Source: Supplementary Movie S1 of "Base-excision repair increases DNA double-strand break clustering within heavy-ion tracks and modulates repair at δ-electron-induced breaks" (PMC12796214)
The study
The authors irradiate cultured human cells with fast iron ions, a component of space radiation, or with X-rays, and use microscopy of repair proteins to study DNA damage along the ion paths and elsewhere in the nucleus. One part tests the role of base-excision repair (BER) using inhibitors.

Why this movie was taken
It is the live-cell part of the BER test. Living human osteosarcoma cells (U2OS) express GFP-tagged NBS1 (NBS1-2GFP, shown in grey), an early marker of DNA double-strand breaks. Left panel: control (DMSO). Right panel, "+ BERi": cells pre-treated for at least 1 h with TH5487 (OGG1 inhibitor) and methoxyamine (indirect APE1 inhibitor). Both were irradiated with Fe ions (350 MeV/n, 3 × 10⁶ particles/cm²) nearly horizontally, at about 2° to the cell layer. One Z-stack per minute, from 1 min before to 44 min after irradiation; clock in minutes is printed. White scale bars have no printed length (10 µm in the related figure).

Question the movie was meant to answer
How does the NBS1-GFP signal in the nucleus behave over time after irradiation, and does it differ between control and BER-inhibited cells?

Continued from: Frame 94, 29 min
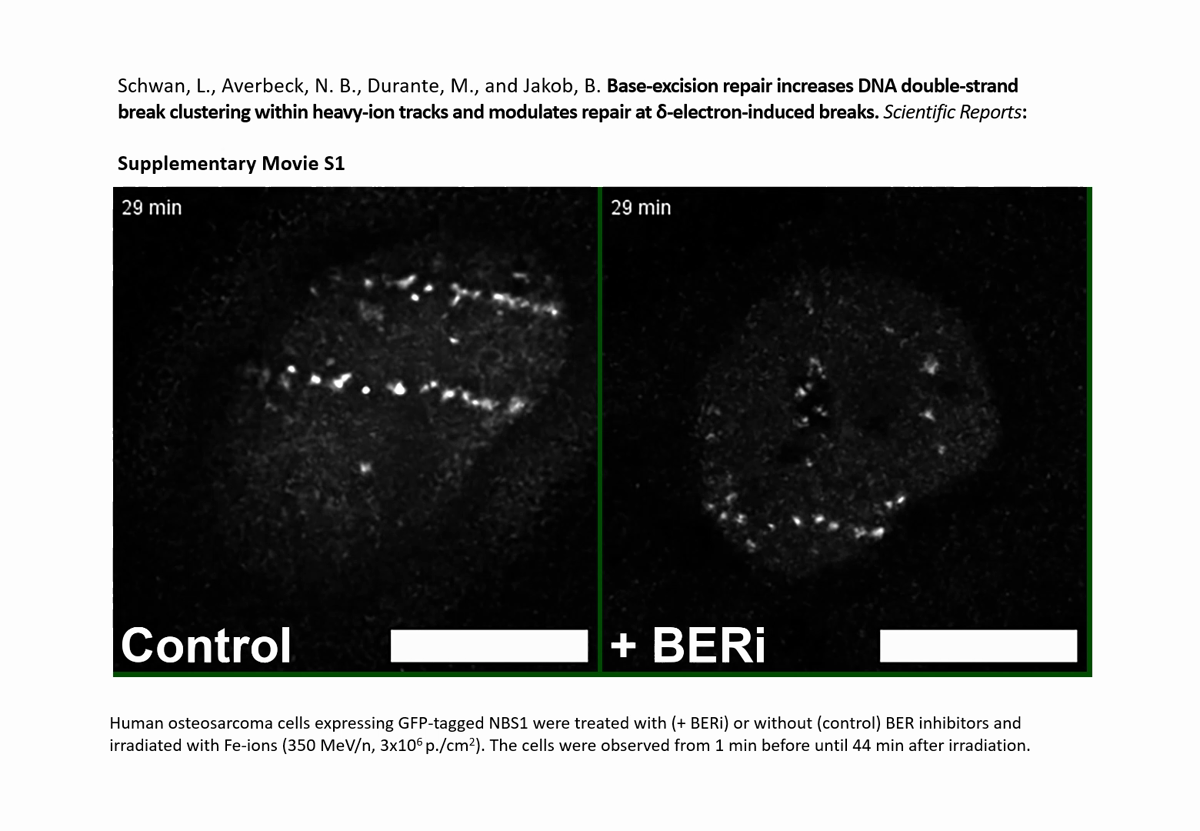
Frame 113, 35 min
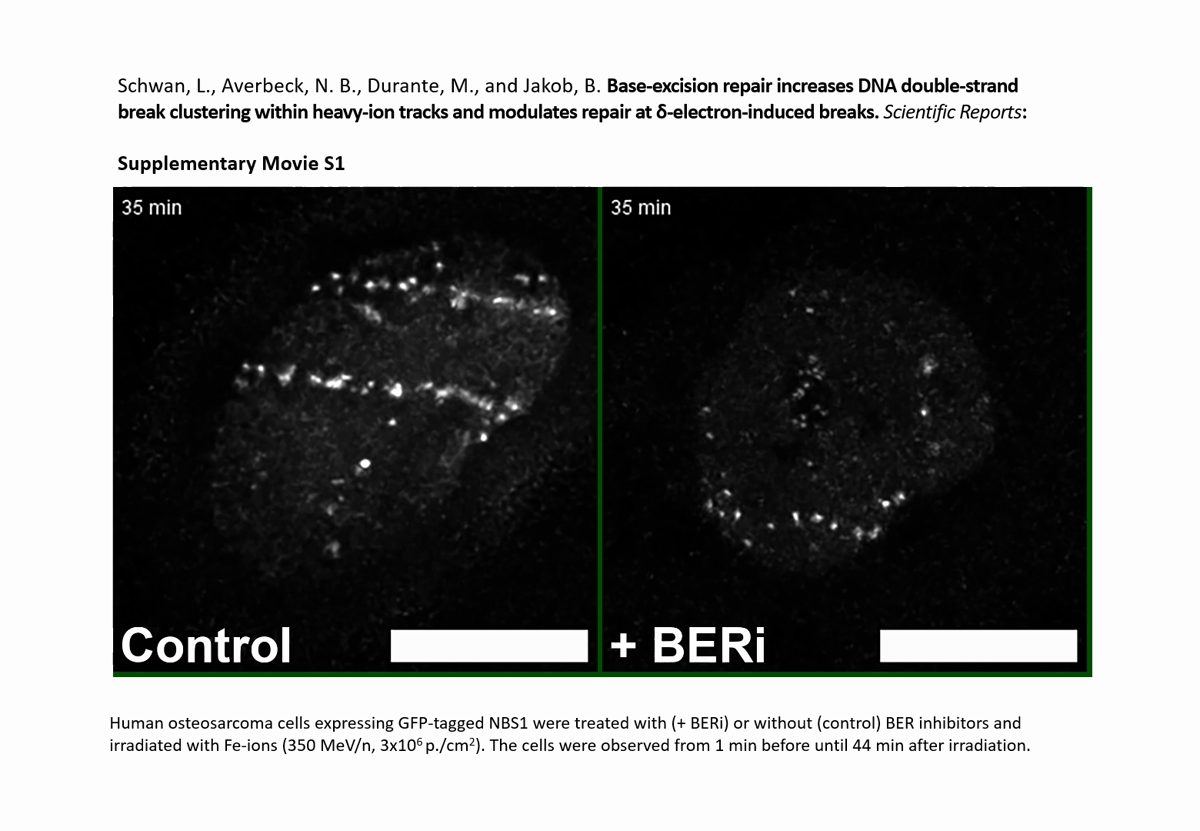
Both nuclei still hold NBS1 on their established tracks at 35 min, so much of the ion damage probably remains unresolved. The control's apparent burst of foci is better explained by a different depth coming into view than by new recruitment. In one step between 31 and 32 min its nuclear edge and blurred far end sharpen together, both tracks regain foci at their faint ends, and spots in the far end reappear close to where they lay in the first minutes. Breaks forming or loading NBS1 would not sharpen the whole nucleus at once. Those spots were therefore out of view, not repaired.

The older compact spot also brightens in that step, but unlike its neighbours it now exceeds its early level, so it may have gained NBS1. A small focus reappears just below the middle row, close to the one last seen at 15 to 16 min. Other off-track foci, along the concave nuclear edge and beyond the track near the nucleoli, could be δ-electron breaks, but their age is unknown. The focus between the tracks fades, which cannot be scored as repair.

The BER-inhibited nucleus, which does not jump in this step, keeps its row of foci, slightly dimmer by 35 min, while its spots around the probable nucleolus fade a little too. Bleaching or drift could explain this, so no inhibitor effect is evident.

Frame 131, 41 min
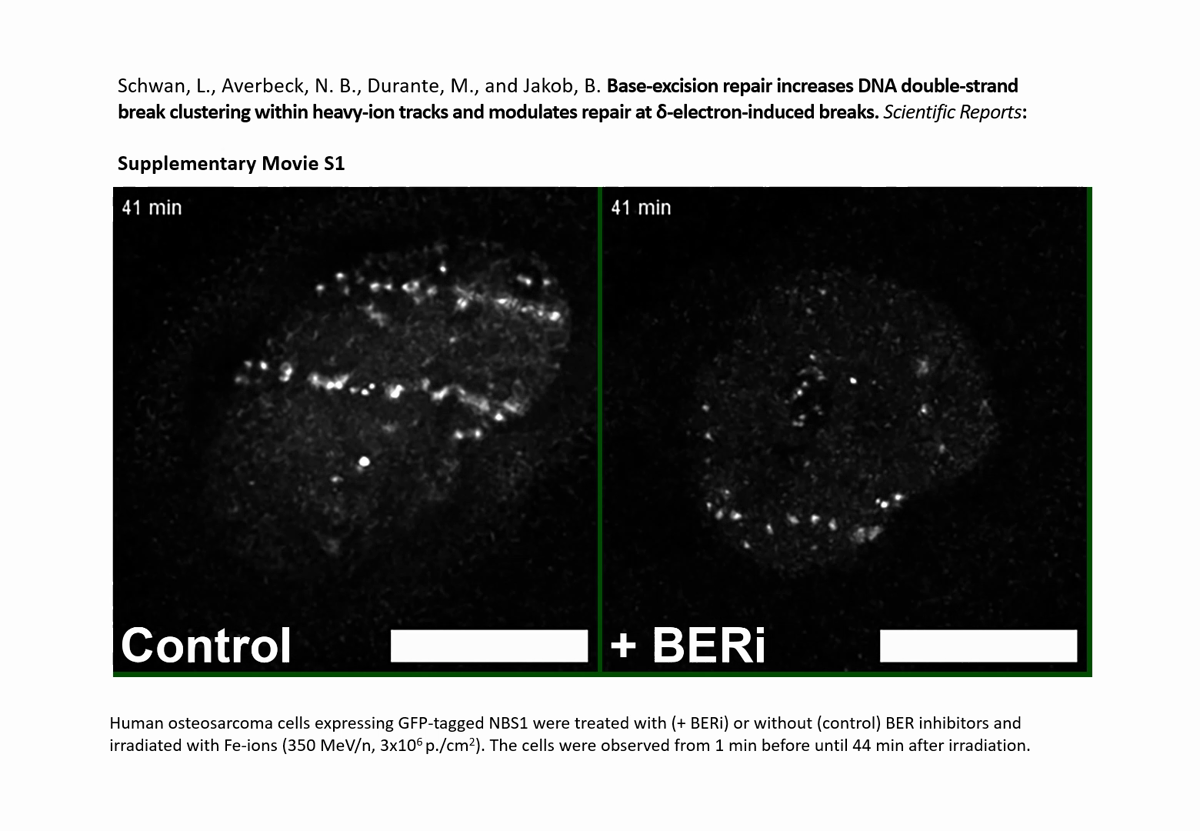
Both nuclei still hold NBS1 on the same tracks at 41 min, so many breaks along the ion paths probably remain unrepaired, as is known for the clustered ends that dense damage leaves. In the control, the foci of both rows keep their order. The main change is in the middle row, where small, compact foci sharpen from about 37 to 38 min in the stretch just beside the bright central site, and persist. NBS1 may be concentrating at separate breaks within one damaged domain, or short-range chromatin motion may have brought them into view.

The small focus just below the middle row becomes diffuse again while the compact pre-existing spot stays bright. Repair is possible, but the far end of the nucleus also blurs.

The BER-inhibited nucleus keeps its track, with foci that fluctuate but no overall loss. The gains are off the track. A compact focus near the probable nucleolus appears at 40 min and doubles by 41 min, at a site with no steady focus before. Two small foci on one nuclear edge also stand out from about 37 min, though weaker signal was there earlier. Their timing could reflect late-forming breaks or foci drifting into view, and the movie cannot separate these. NBS1 retention still shows no clear inhibitor effect.

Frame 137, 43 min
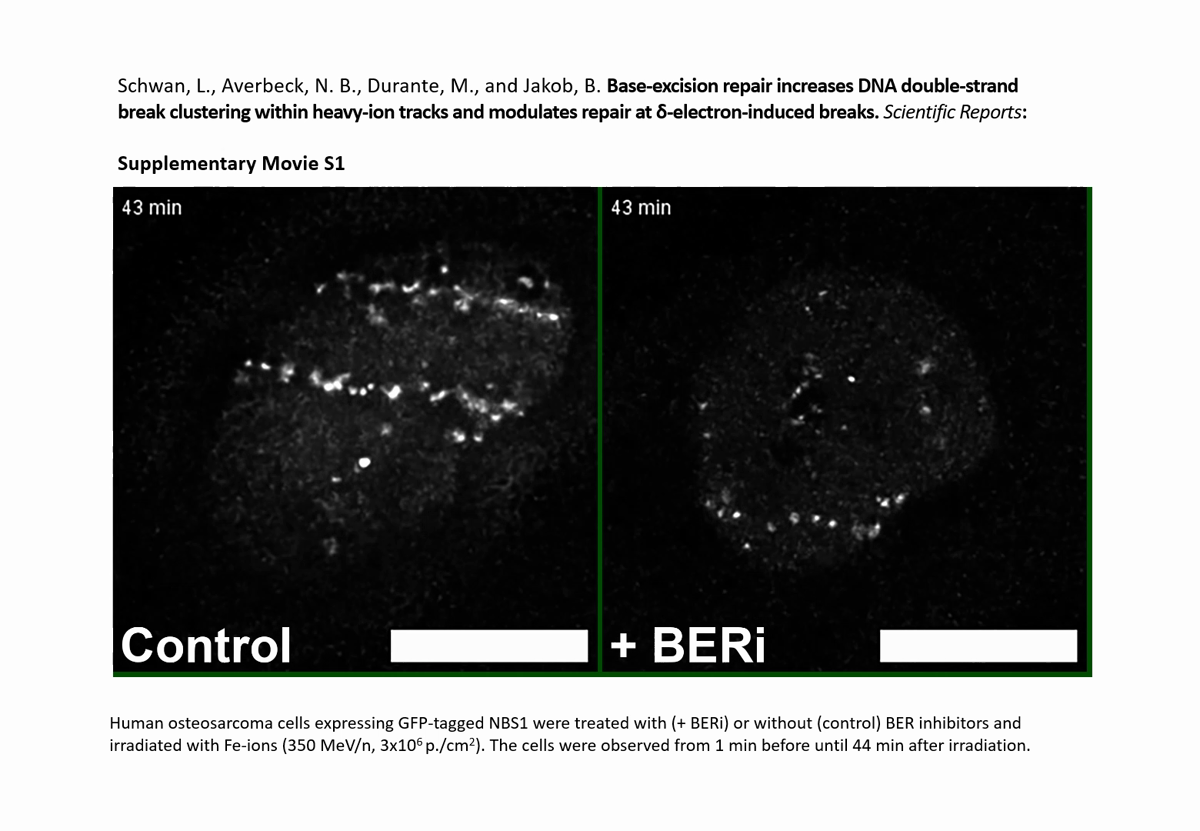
Both nuclei are still on the plateau, with no new ion path and no wholesale release of NBS1, so the γH2AX-MDC1 platform probably persists along much of the damage at 43 min. In the control, the small foci beside the bright central site stay separate and in order, which favours distinct NBS1 assemblies within one damaged stretch over a momentary focus effect. Toward one nuclear edge, the middle-row chain looks more broken up by 43 min, probably from short-range chromatin motion or NBS1 exchange. The focus just below that row becomes more compact again, so its diffuse phase was not repair.

The BER-inhibited nucleus keeps its single track, with individual foci flickering from minute to minute. The compact focus near the probable nucleolus holds its brightness from 41 through 43 min, so it is a lasting NBS1 assembly rather than a flicker, though whether it formed late or drifted into view remains unknown. Both cells recruit and retain NBS1; whether inhibition changes the number or clustering of breaks needs many nuclei.

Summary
NBS1, within MRE11-RAD50-NBS1, binds broken DNA ends. ATM, γH2AX and MDC1 are known to load more onto flanking chromatin, making breaks visible as foci.

Before irradiation, both nuclei hold mostly diffuse NBS1 plus a few older foci. In the control, NBS1 begins marking one ion path at about 1 min, gains fastest there up to 3 min, and marks a second, nearly parallel path by 4–5 min. The BER-inhibited nucleus brightens one off-track focus from 1 min and forms one shorter track from about 4 min. Track foci brighten and broaden to about 11 min and approach a plateau by 17 min. Both nuclei then retain their tracks through 43 min, consistent with many unresolved breaks, though NBS1 can outlast end-joining. Foci largely keep their order, so damaged chromatin moves only locally while probably exchanging NBS1. The diffuse pool dims, and in the inhibited nucleus the whole signal, foci included, falls by about half. Binding only redistributes NBS1, so bleaching is probably the main cause, and the steady track foci lose less than the rest. In the control, many foci fade from about 13 min and return in one step at 32 min when the nucleus comes back into focus, so disappearance cannot be scored as repair.

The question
The movie answers the question partly. It clearly shows NBS1 changing from a diffuse pool (-1 min) to linear arrays of foci (5 min), which mature by 17 min and persist at 35 and 43 min. It also shows that recruitment and retention continue under the inhibitors, assuming these work.

The inhibited track is shorter, fainter and later than the control's first track, reaching half its plateau at about 5–6 min against about 4 min, but hit position, depth and local damage could explain that; half of the control's second track rose as late, at about 5 min. An earlier study with 350 MeV/u iron ions and a similar inhibitor pair found no change in NBS1 timing on tracks, over 12–13 nuclei, but fewer and later isolated breaks after X-rays (PMC6989695). With one nucleus per condition, an effect on break clustering or δ-electron break repair is not established here. The printed title claims both, but that rests on evidence beyond this movie.

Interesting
1. A compact control spot between the middle track and the far end of the nucleus predates irradiation and from 32 to 43 min is nearly twice as bright as in the first 10 min, while its refocused neighbours return no brighter than before. It could be a telomeric PML body or persistent break gaining NBS1. Moderate confidence in the gain, low in its cause. Test: telomere and PML labels, full-volume intensities, sham-irradiated cells.

2. The inhibited nucleus gains compact off-track foci late: one beside the nuclear edge from 11–14 min that lasts to the end, and one near the probable nucleolus from 40 min. They gain while the nucleus as a whole bleaches. Breaks made or recognised late would fit, but drift into view or spontaneous damage could explain them, and the control's focus loss prevents a fair comparison. Moderate confidence in the foci, low in the cause. Test: time of first appearance for off-track foci in many nuclei, with and without inhibitors and irradiation.

3. The control's middle track, fairly straight at 5 min, is more irregular toward one nuclear edge by 35–43 min. Damaged chromatin may move or cluster locally, and submicron motion of such foci is known (PMC3961414). Part of the change comes with refocusing at 32 min, and the inhibited track also bends slightly as its nucleus changes shape. Low confidence in the cause. Test: 3D tracking against labelled undamaged chromatin, with and without BER inhibitors.

